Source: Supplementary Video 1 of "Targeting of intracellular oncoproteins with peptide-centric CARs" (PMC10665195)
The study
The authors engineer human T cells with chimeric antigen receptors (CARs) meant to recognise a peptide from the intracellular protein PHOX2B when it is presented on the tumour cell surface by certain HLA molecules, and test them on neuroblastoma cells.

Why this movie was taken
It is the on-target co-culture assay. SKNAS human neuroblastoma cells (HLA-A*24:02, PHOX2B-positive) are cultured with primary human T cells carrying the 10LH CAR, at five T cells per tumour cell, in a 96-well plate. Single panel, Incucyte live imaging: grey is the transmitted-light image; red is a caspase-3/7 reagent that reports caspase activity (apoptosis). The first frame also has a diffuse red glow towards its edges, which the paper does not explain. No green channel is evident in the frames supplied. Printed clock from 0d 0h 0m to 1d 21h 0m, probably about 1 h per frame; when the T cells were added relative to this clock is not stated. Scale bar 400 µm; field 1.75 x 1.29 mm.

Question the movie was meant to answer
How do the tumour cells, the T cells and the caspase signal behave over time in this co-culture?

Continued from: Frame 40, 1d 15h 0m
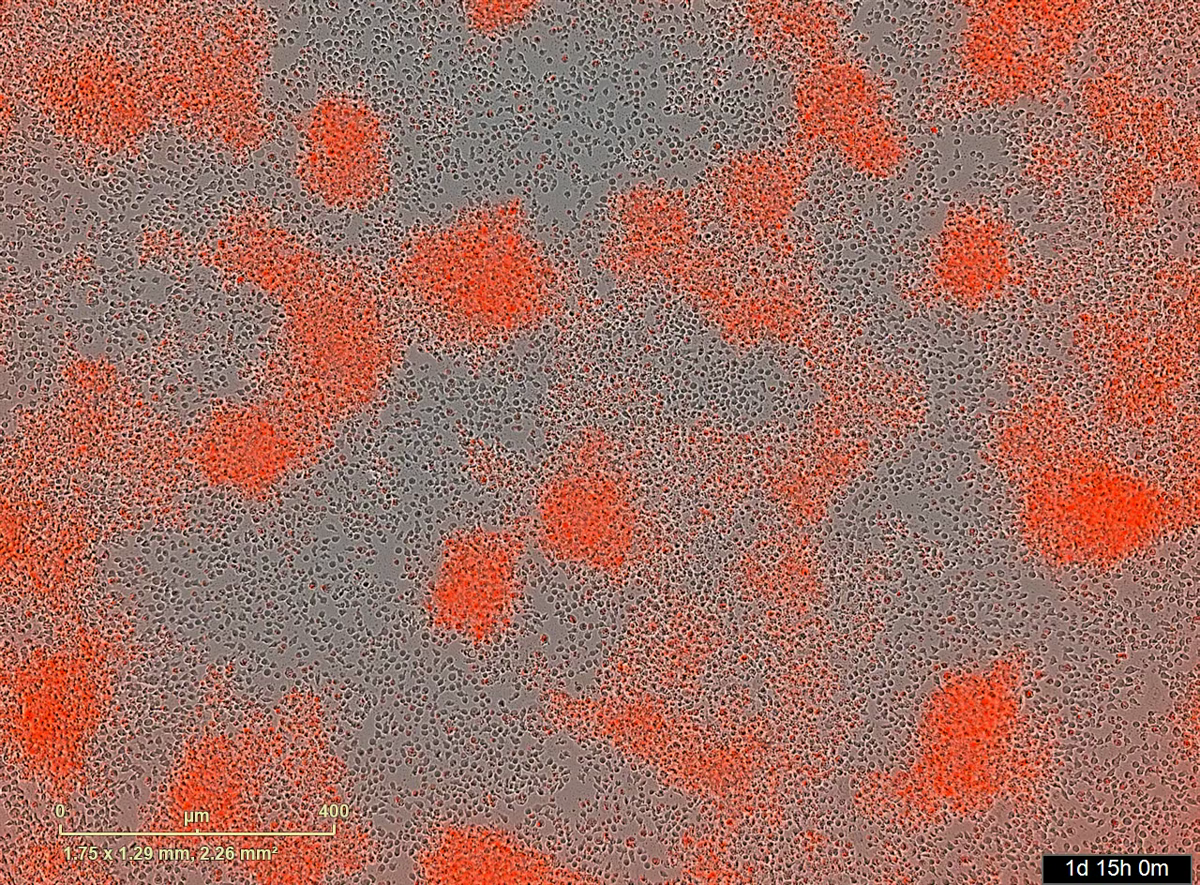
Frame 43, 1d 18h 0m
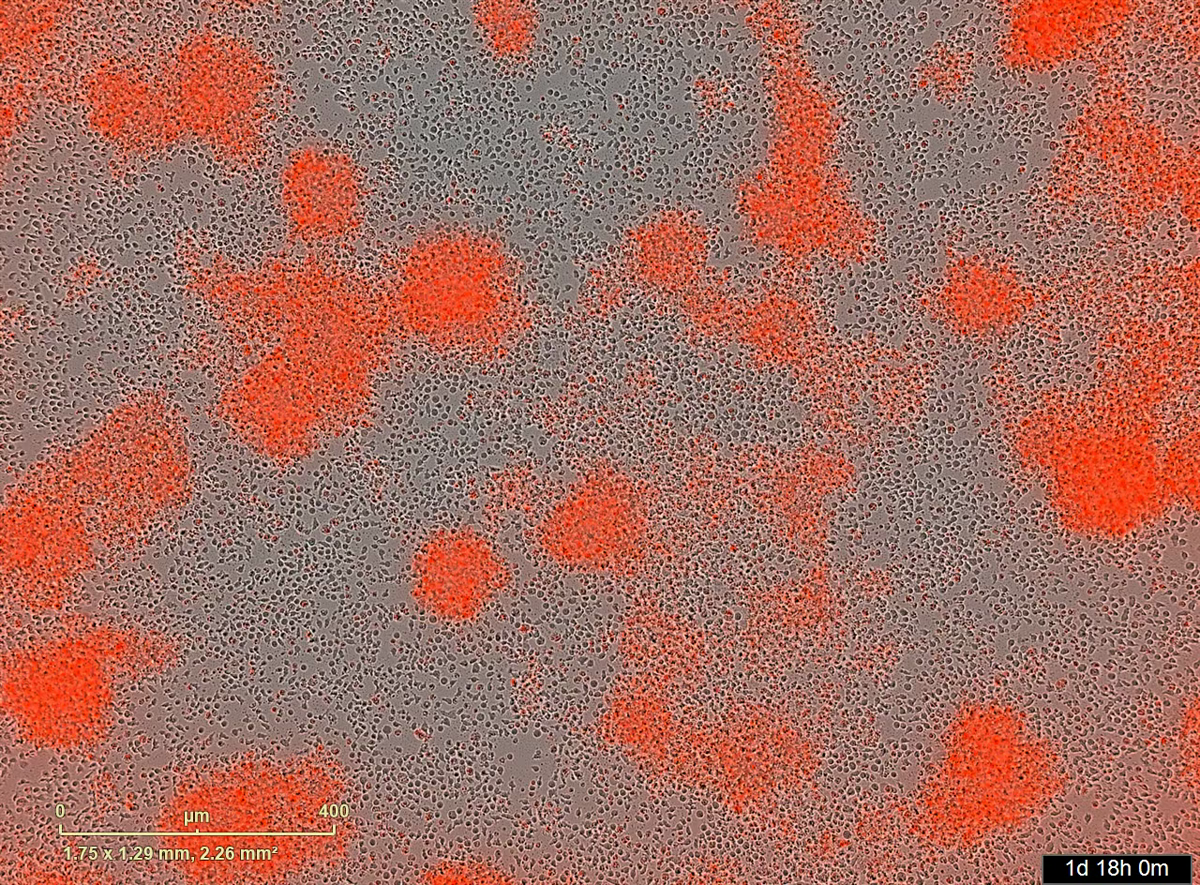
The aggregates are behaving like soft, cohesive tissue, shortening their exposed edges as their cells pull together. The arc left of centre folds inward over three hours: its lower lobe merges with the middle, its hollow side largely fills, and by 42 h it is a broad mass touching the focus to its right. At the left edge, a diffuse patch contracts into a sharply bounded body, mostly after 41 h. Cohesion is not permanent, however. In the upper right-centre, one lobe leaves its cluster and joins the neighbouring strand.

Foci move by roughly 20 to 75 µm in these three hours, about 7 to 25 µm per hour. Single T cells elsewhere crawl at several µm per minute, so this slow drift fits many attached cells pulling in partly opposed directions. Clumps tighten, but the field's background-corrected caspase signal still rises by about 9%, so a slower trickle of apoptosis probably persists, unless cells already positive are brightening or moving in from outside the field. Mostly caspase-negative small cells persist in the clearings without a visible tumour sheet, so local loss appears sustained, though survivors inside clumps remain possible.

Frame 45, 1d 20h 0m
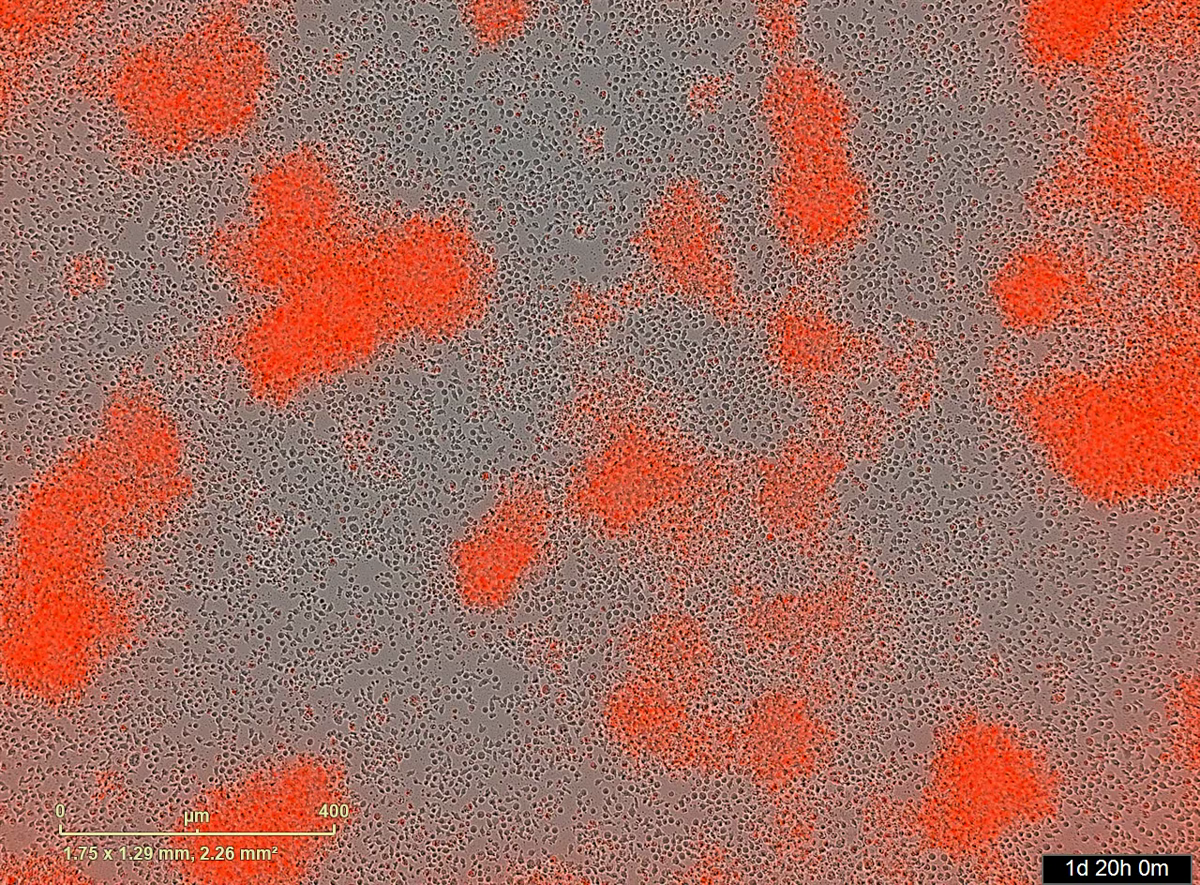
The aggregates are fusing faster than they separate, as expected of cohesive clumps whose living cells keep pulling on shared contacts. Left of centre, the folded mass joins both its right-hand neighbour and the focus above through broad necks by 43 h, and by 44 h they make one dense three-lobed body. Two bodies at the left edge meet by 43 h and form a continuous column. In the lower-centre pair, the left focus takes in a loose patch and elongates toward its partner. Elsewhere, a band between two foci thins as each rounds up.

A clearing in the middle now holds closely packed but mostly caspase-negative cells, probably living T cells. Crowding alone therefore does not create strong signal; aggregates seem enriched in caspase-positive cells, perhaps because dying cells stick together or die there. The field's total caspase signal changes by only about 1% over these two hours, after rising since 12 h, so the brightening is now almost all tightening. New apoptosis has probably slowed, perhaps because few reachable tumour cells remain. No tumour sheet visibly returns.

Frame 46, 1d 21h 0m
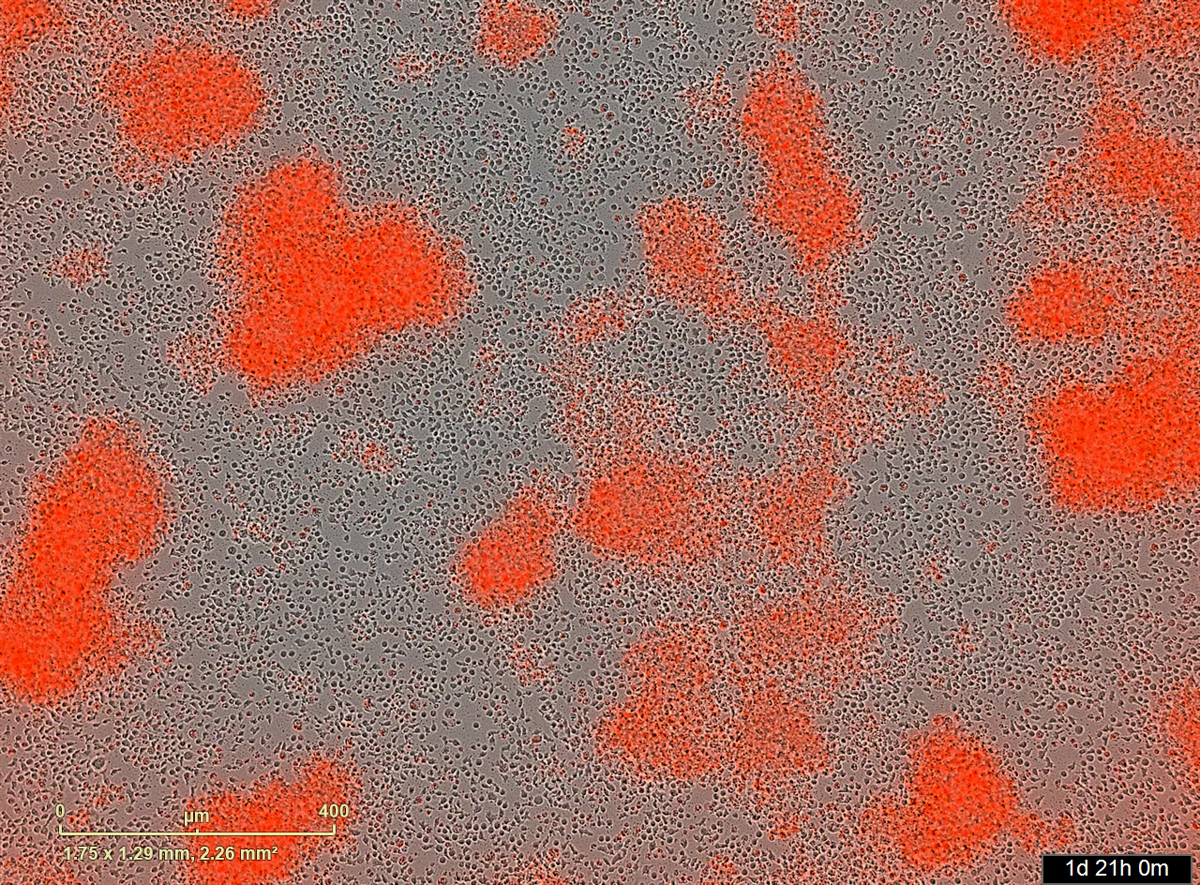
The living cells in the aggregates probably keep pulling on one another, so the newly fused mass left of centre is rounding into a single body. In one hour its left-hand notch fills and its lower tip and right lobe draw in, while the cleft between its upper and right lobes remains. The left-edge column also becomes smoother. In the lower centre, the left focus and its neighbour now almost touch, and below them a focus joins the patch above it. Foci elsewhere shift up to about 50 µm in different directions, so this is still not uniform drift. The total caspase signal stays nearly flat, so the change is mainly rearrangement.

Separate, mostly caspase-negative cells, probably living T cells, still occupy the clearings, with no polygonal tumour sheet visible. Over 45 hours, the movie supports T cell arrival, widespread apoptosis and lasting loss of the sheet, as expected of CAR killing. In the paper's off-target co-culture with PHOX2B-negative SW620 cells, caspase signal fades and neither aggregates nor clearings form, which fits antigen dependence. The two tumour lines differ in other ways, however, and this movie cannot show which cells died or whether tumour cells survive inside clumps.

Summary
10LH CAR T cells are designed to recognise a PHOX2B peptide that tumour cells display on HLA-A*24:02, then release perforin and granzymes, which can activate caspase-3/7. At 0 h, SKNAS cells form a nearly continuous sheet without distinct cell-sized caspase signal. Small round cells, almost certainly the T cells, appear abruptly at 1 to 2 h and carpet the sheet by 3 h, when small caspase-positive spots become widespread. These spots thin somewhat by 12 h as clumps emerge, and by 18 h many caspase-positive patches exceed 100 µm. From about 16 to 18 h, clearings without polygonal tumour cells open, probably because dying tumour cells lose adhesion; a granular patch that may be residual sheet is still exposed at 27 h. By 30 h, dense caspase-rich aggregates stand apart from these clearings. From 30 to 45 h the aggregates move, fuse, sometimes separate and round up, probably pulled by living T cells. Total caspase signal, corrected for background, climbs from 12 h to about 42 h, then levels off. Mostly caspase-negative small cells, probably T cells, persist between the aggregates, and no tumour sheet visibly returns.

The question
The movie answers this largely. The sequence is clear: an intact sheet at 0 h, small cells covering it by 3 h, growing caspase-positive patches and the first clearing at 18 h, clearings beside dense aggregates at 30 h, and compact, merging aggregates at 42 to 45 h. Because the field's total signal roughly triples between 12 and 42 h, apoptosis probably continued through that time; gathering of dead cells alone would not do this. The frames do not identify which cells died, exclude survivors inside aggregates or give a killing rate, because dead cells can retain the reporter. The paper's companion co-culture of 10LH T cells with PHOX2B-negative SW620 cells shows a similar early wave of spots, but it fades and no aggregates or clearings form. That supports antigen dependence. It is a different tumour line, however, and no untransduced T cells or tumour-only culture are available here, so PHOX2B specificity is supported but not proven.

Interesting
First, the aggregates behave like soft, cohesive tissue. Three foci fuse by 43 to 44 h and the mass begins rounding by 45 h. I am confident of the fusion, less so that T cell adhesion and contractility drive it. Labelled T cells, with LFA-1 or myosin II blocked after the sheet is lost, would test this.

Second, caspase-positive cells concentrate in aggregates, while even closely packed cells in one clearing at 44 h are mostly negative. Death may occur inside aggregates, or dying cells may be gathered there. The enrichment is clear; its cause is not. Tracking separately labelled tumour and T cells with the caspase reporter, plus confocal imaging, would distinguish these and reveal survivors.

Third, small caspase-positive spots spread within about an hour of T cell arrival. Because they also appear with antigen-negative SW620 cells, much of this wave probably does not depend on PHOX2B, and I favour handling-related T cell death. T cells cultured alone and a granzyme B inhibitor would confirm it.

